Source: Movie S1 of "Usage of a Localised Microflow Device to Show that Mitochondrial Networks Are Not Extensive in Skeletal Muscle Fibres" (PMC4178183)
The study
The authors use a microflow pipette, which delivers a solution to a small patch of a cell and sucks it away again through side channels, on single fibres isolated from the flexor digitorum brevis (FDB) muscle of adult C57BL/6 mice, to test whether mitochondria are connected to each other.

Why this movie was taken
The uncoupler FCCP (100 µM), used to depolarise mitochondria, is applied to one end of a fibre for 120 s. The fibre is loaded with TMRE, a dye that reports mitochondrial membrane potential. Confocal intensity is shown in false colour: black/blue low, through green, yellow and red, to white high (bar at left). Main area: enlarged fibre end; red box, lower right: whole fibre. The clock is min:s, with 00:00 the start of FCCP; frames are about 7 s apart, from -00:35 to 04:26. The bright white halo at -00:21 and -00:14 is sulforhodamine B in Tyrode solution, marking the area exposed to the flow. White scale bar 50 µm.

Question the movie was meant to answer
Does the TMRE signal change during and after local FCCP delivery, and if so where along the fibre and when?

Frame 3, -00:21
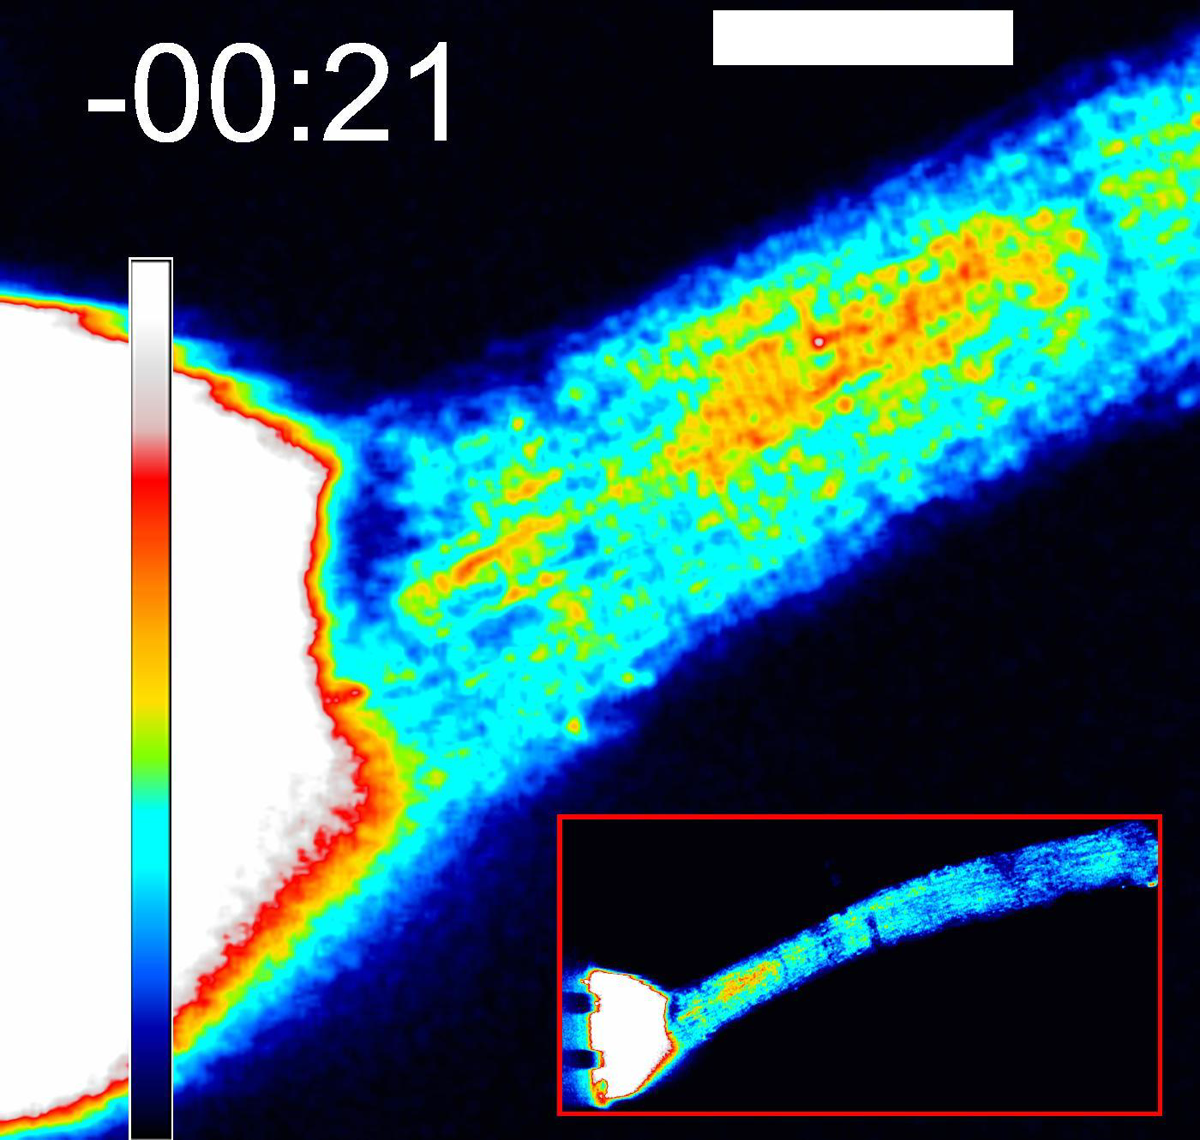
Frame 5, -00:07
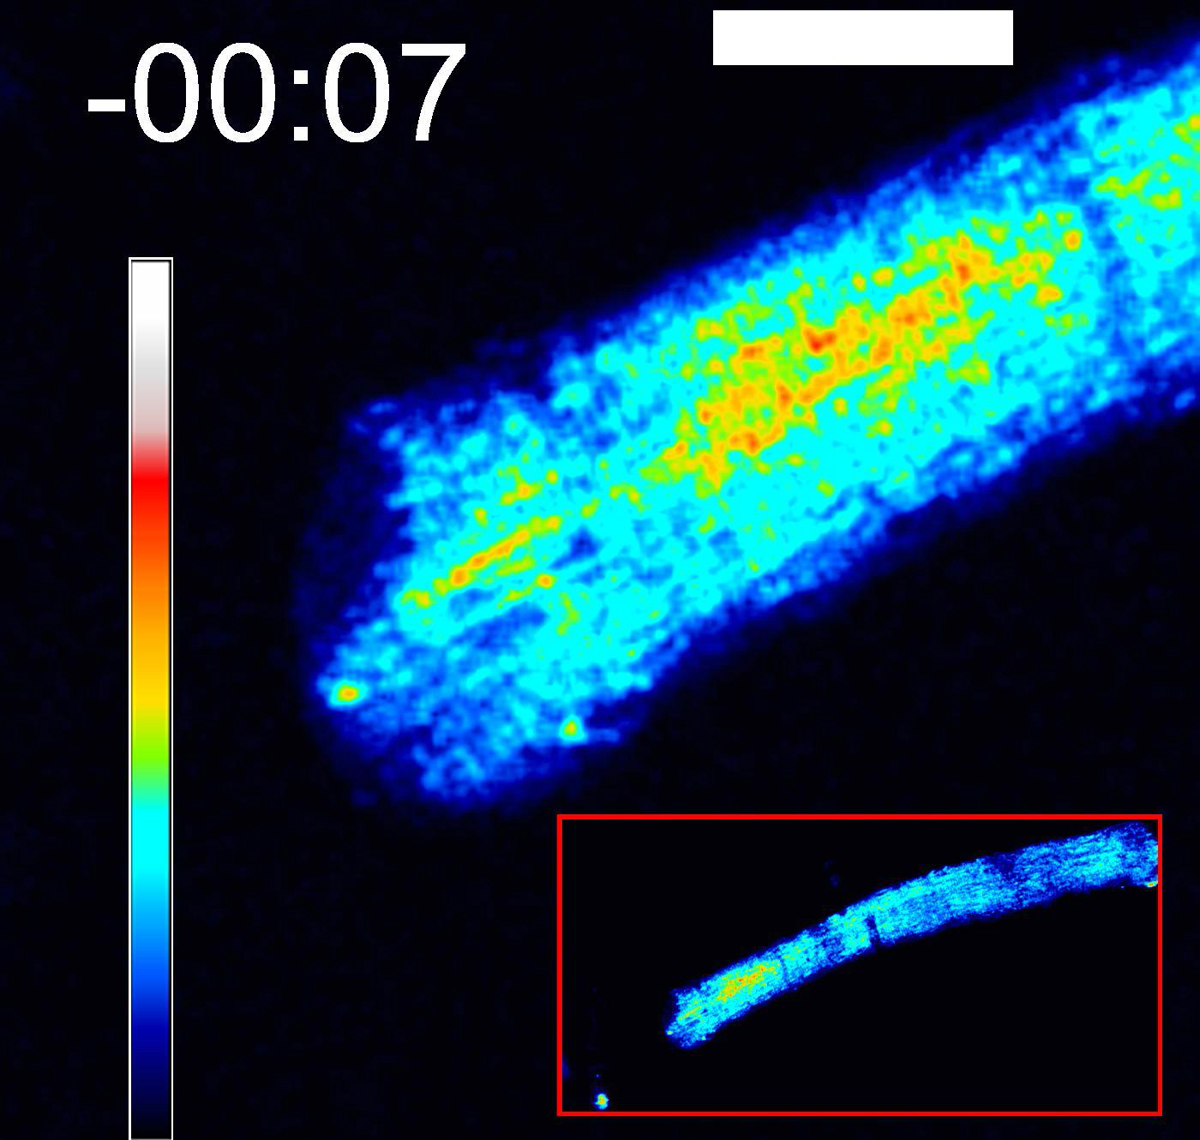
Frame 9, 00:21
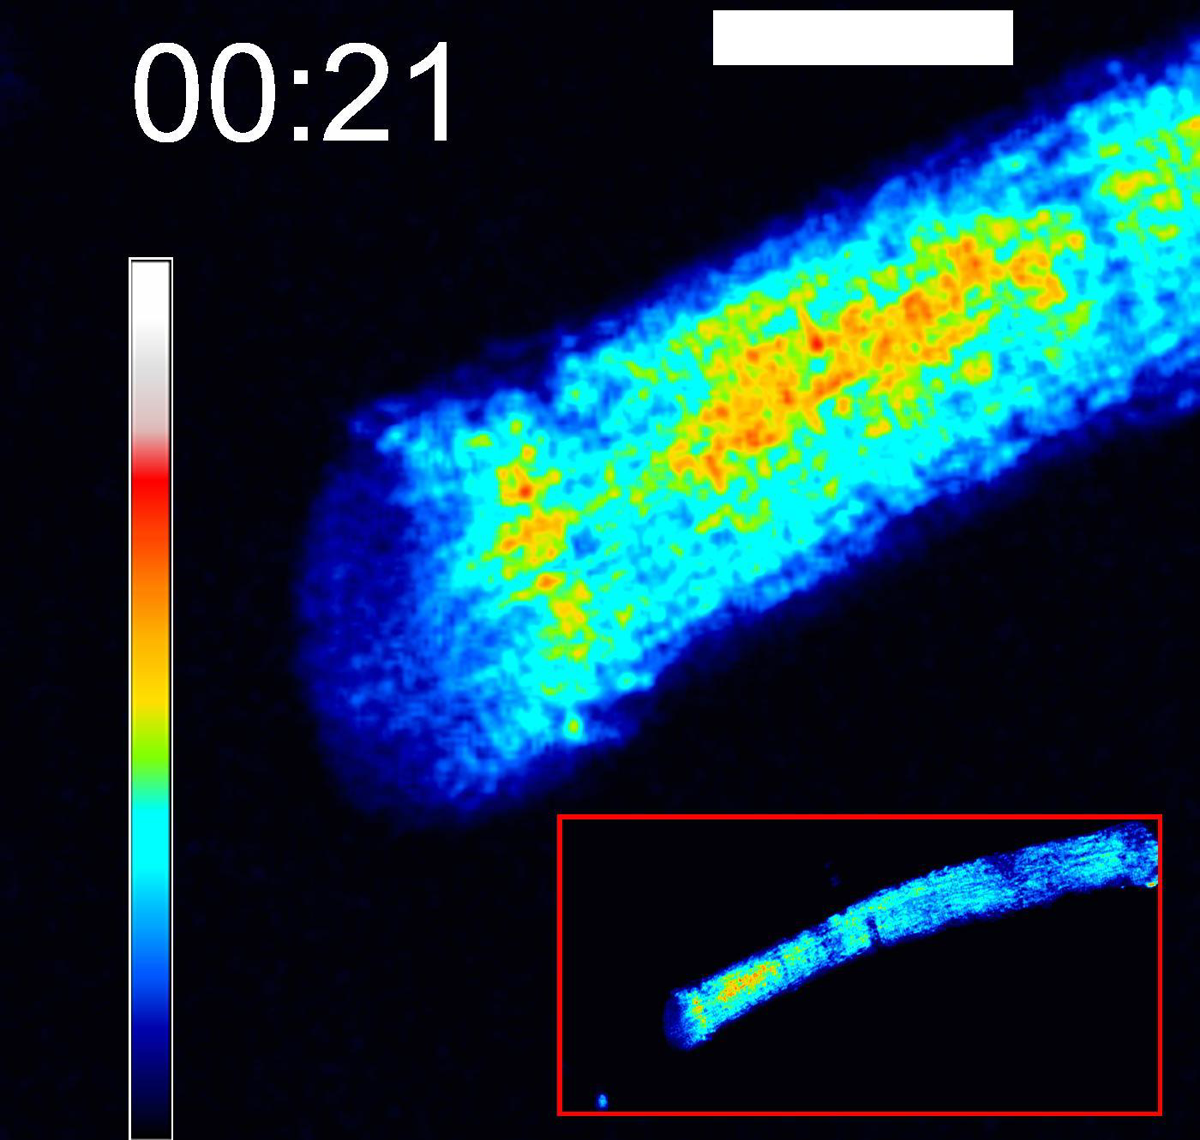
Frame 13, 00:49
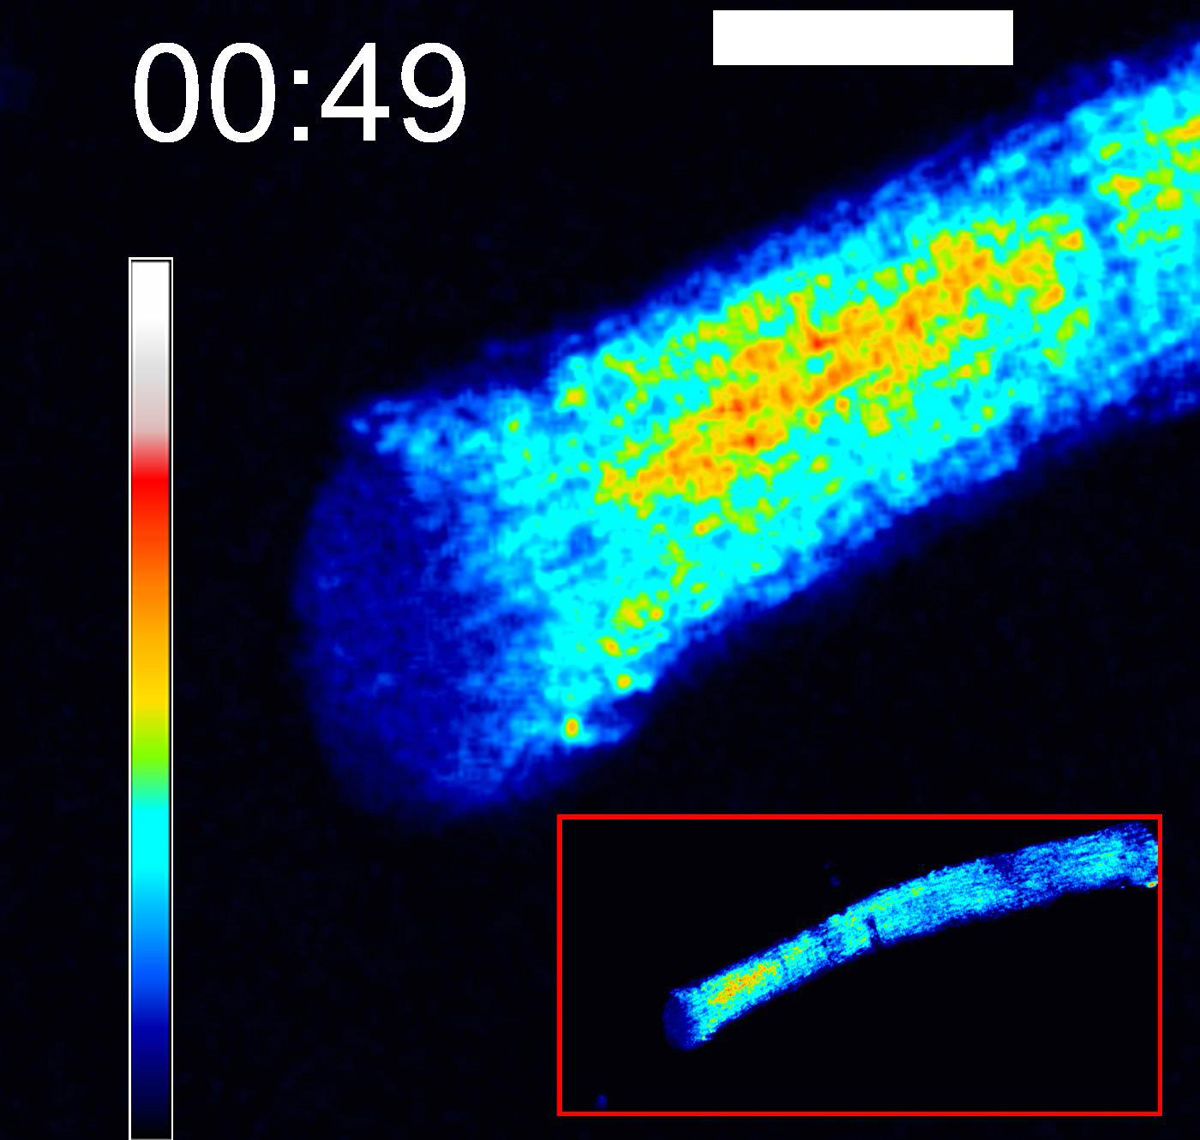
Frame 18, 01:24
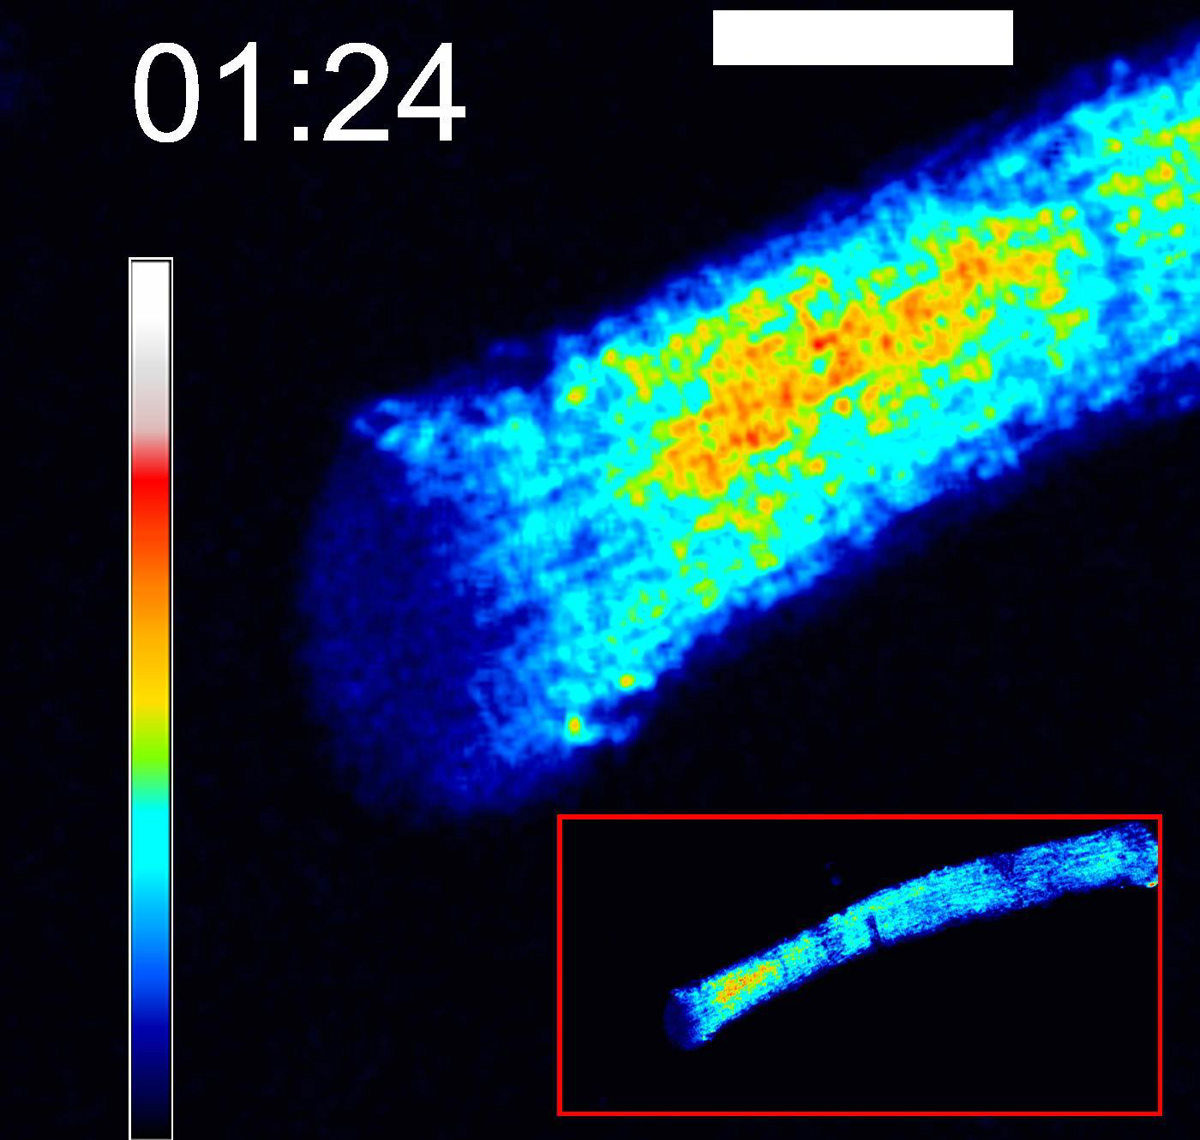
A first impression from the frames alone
A wave of raised TMRE runs inward ahead of the depolarisation, and the mitochondria it has passed then lose dye. Seen: at 00:14-00:21 a narrow band ahead of the loss rises about 10% above its own baseline. It widens and moves inward, merges with the tip-facing side of the bright core by 00:49, and the places it leaves then dim. The far fibre does not rise with it. Established: TMRE is a redistributing cation and can self-quench at high load. Inference: still-polarised mitochondria may be capturing dye released by depolarised neighbours. Alternatively, a low leading dose of FCCP may dequench TMRE, or the mitochondria may truly hyperpolarise. The three readings have different meanings: the first makes the band a tracer of cytosolic dye transport, the second would place the true depolarisation front deeper than the visible loss, and the third would be a real response of neighbours.

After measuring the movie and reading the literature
Healthy mitochondria soak up dye from uncoupled neighbours
When part of a muscle fibre is treated with an uncoupler, the next stretch of still-charged mitochondria brightens, most likely by taking up the voltage dye lost beside it, as the paper itself says and plots.

What is missing comes first: no movie uses a dye that stays put, several dye loads, or a trace of FCCP itself. The cause below is therefore inferred.

The observation is right. As FCCP reaches the fibre end in Movie S1, TMRE falls there and a raised band runs ahead of the loss: 38 µm from the tip at 00:14 (+7%), 62 µm at 00:49 (+15%), 70 µm at 01:24 (+11%), about 82 µm near 03:00. Noise is about 1% per bin, drift about 0.2 µm, and 95-105 µm stays within 3%. Places passed then dim, for example 44-52 µm from 1.13 to 0.74. In Movie S2 the rise appears at both applications, making 3 of 3 applications in 2 fibres.

Of the reader's three meanings, dye capture fits best. The strongest case is a single event. In Movie S2, mitochondria at the edge of the first site were dim before the second dose, at about a third of their first signal. While the second site lost dye, this edge rose from 28 to 71 in about 90 s and stayed bright; in two minutes without FCCP it had gained about 7. Dim and less dim parts gained similar amounts. Dye-poor mitochondria have little quenched dye to unmask, so this speaks against dequenching as the main cause.

Some measurements cut the other way. In a few early S2 frames the gain exceeds the loss, up to 8.0% against 3.7%, which simple transfer cannot give. The excess is close to frame-to-frame variation and is not clear in the whole-fibre inset, but some early dequenching may be present. The core of the first site refilled late and only to under half. Later, gain is well below loss; the authors say that dye also leaves the cell.

The paper already reports the main point. It says that released TMRE "appeared to be taken up by neighbouring mitochondria" about 50 µm away, and repeats it in the Discussion. Figure 2F, trace 2, rises to about 1.13 and falls to about 0.88, as a fixed window would show when the crest passes. Figure 3C and E show the larger rises. Figures 1, 4 and 5 add nothing on the band. The text does not mention the travel or the refilling; the first follows from a spreading loss, and the second rests on one border of one fibre. The outside papers I opened are not closer. The finding is real, its dye-capture reading is likely but unproven, and it is not new.

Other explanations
1. Dequenching by a low leading dose of FCCP: 12% as main cause; a contribution to the first 10-20 s is quite possible. For: gain exceeds loss in a few early S2 frames (near noise); a brief 1.1-1.36 brightening crosses the S2 fibre ahead of the loss; each S1 position inside about 70 µm rises then falls. Against: dim, dye-poor mitochondria more than double and stay bright after FCCP stops (1 of 1 event); gain does not grow with starting brightness.
2. True hyperpolarisation of neighbours: 4%. For: TMRE alone cannot exclude it. Against: timing follows dye loss beside it, and the relative rise is largest where dye was depleted (inference).
3. Movement, focus, bleaching or display: 1%. Against: drift about 0.2 µm or less in S1, flat far fibre, moving local crest present in raw data, repeat in S2. Focus change at one place cannot be measured directly.

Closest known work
Nearest: PMC4178183, the source (opened, read). Same rise and same dye-uptake explanation. It uses fixed regions, so the travel of the crest is not described; what is left is that travel and the refilling at one border of Movie S2.
PMC6269443 (opened, passages only): local photo-uncoupling with 5 nM TMRM in striated muscle, read over micrometres and 1-2 s. Similar design, shorter time and distance; the passages I read do not describe dye gain by neighbours; its supplement was not opened.
PMC3587568 (opened, passages only): TMRM in neurons; FCCP moves dye from mitochondria to cytosol, and shifts between quenched and unquenched dye give rises and waves. Makes dequenching a fair rival; different cells, bath application, waves at 2.5 µM dye.
PMC10627182 (not opened; abstract only): another potential dye; background.

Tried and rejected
Drift, field-wide dips and display scaling as the cause: rejected. Gain tied to starting brightness, as dequenching might predict: not seen in S1 or at the edge of site 1; at the S2 lower border gains were 22, 24, 28, 12 units by quartile, also not growing. Dye balance: no exact balance possible; early gain exceeds loss in a few S2 frames, near noise. Fine contrast: uninformative. One drift script failed and was rerun. Nine literature searches returned no closer paper; these cover open-access titles and abstracts only, so absence is weak evidence.

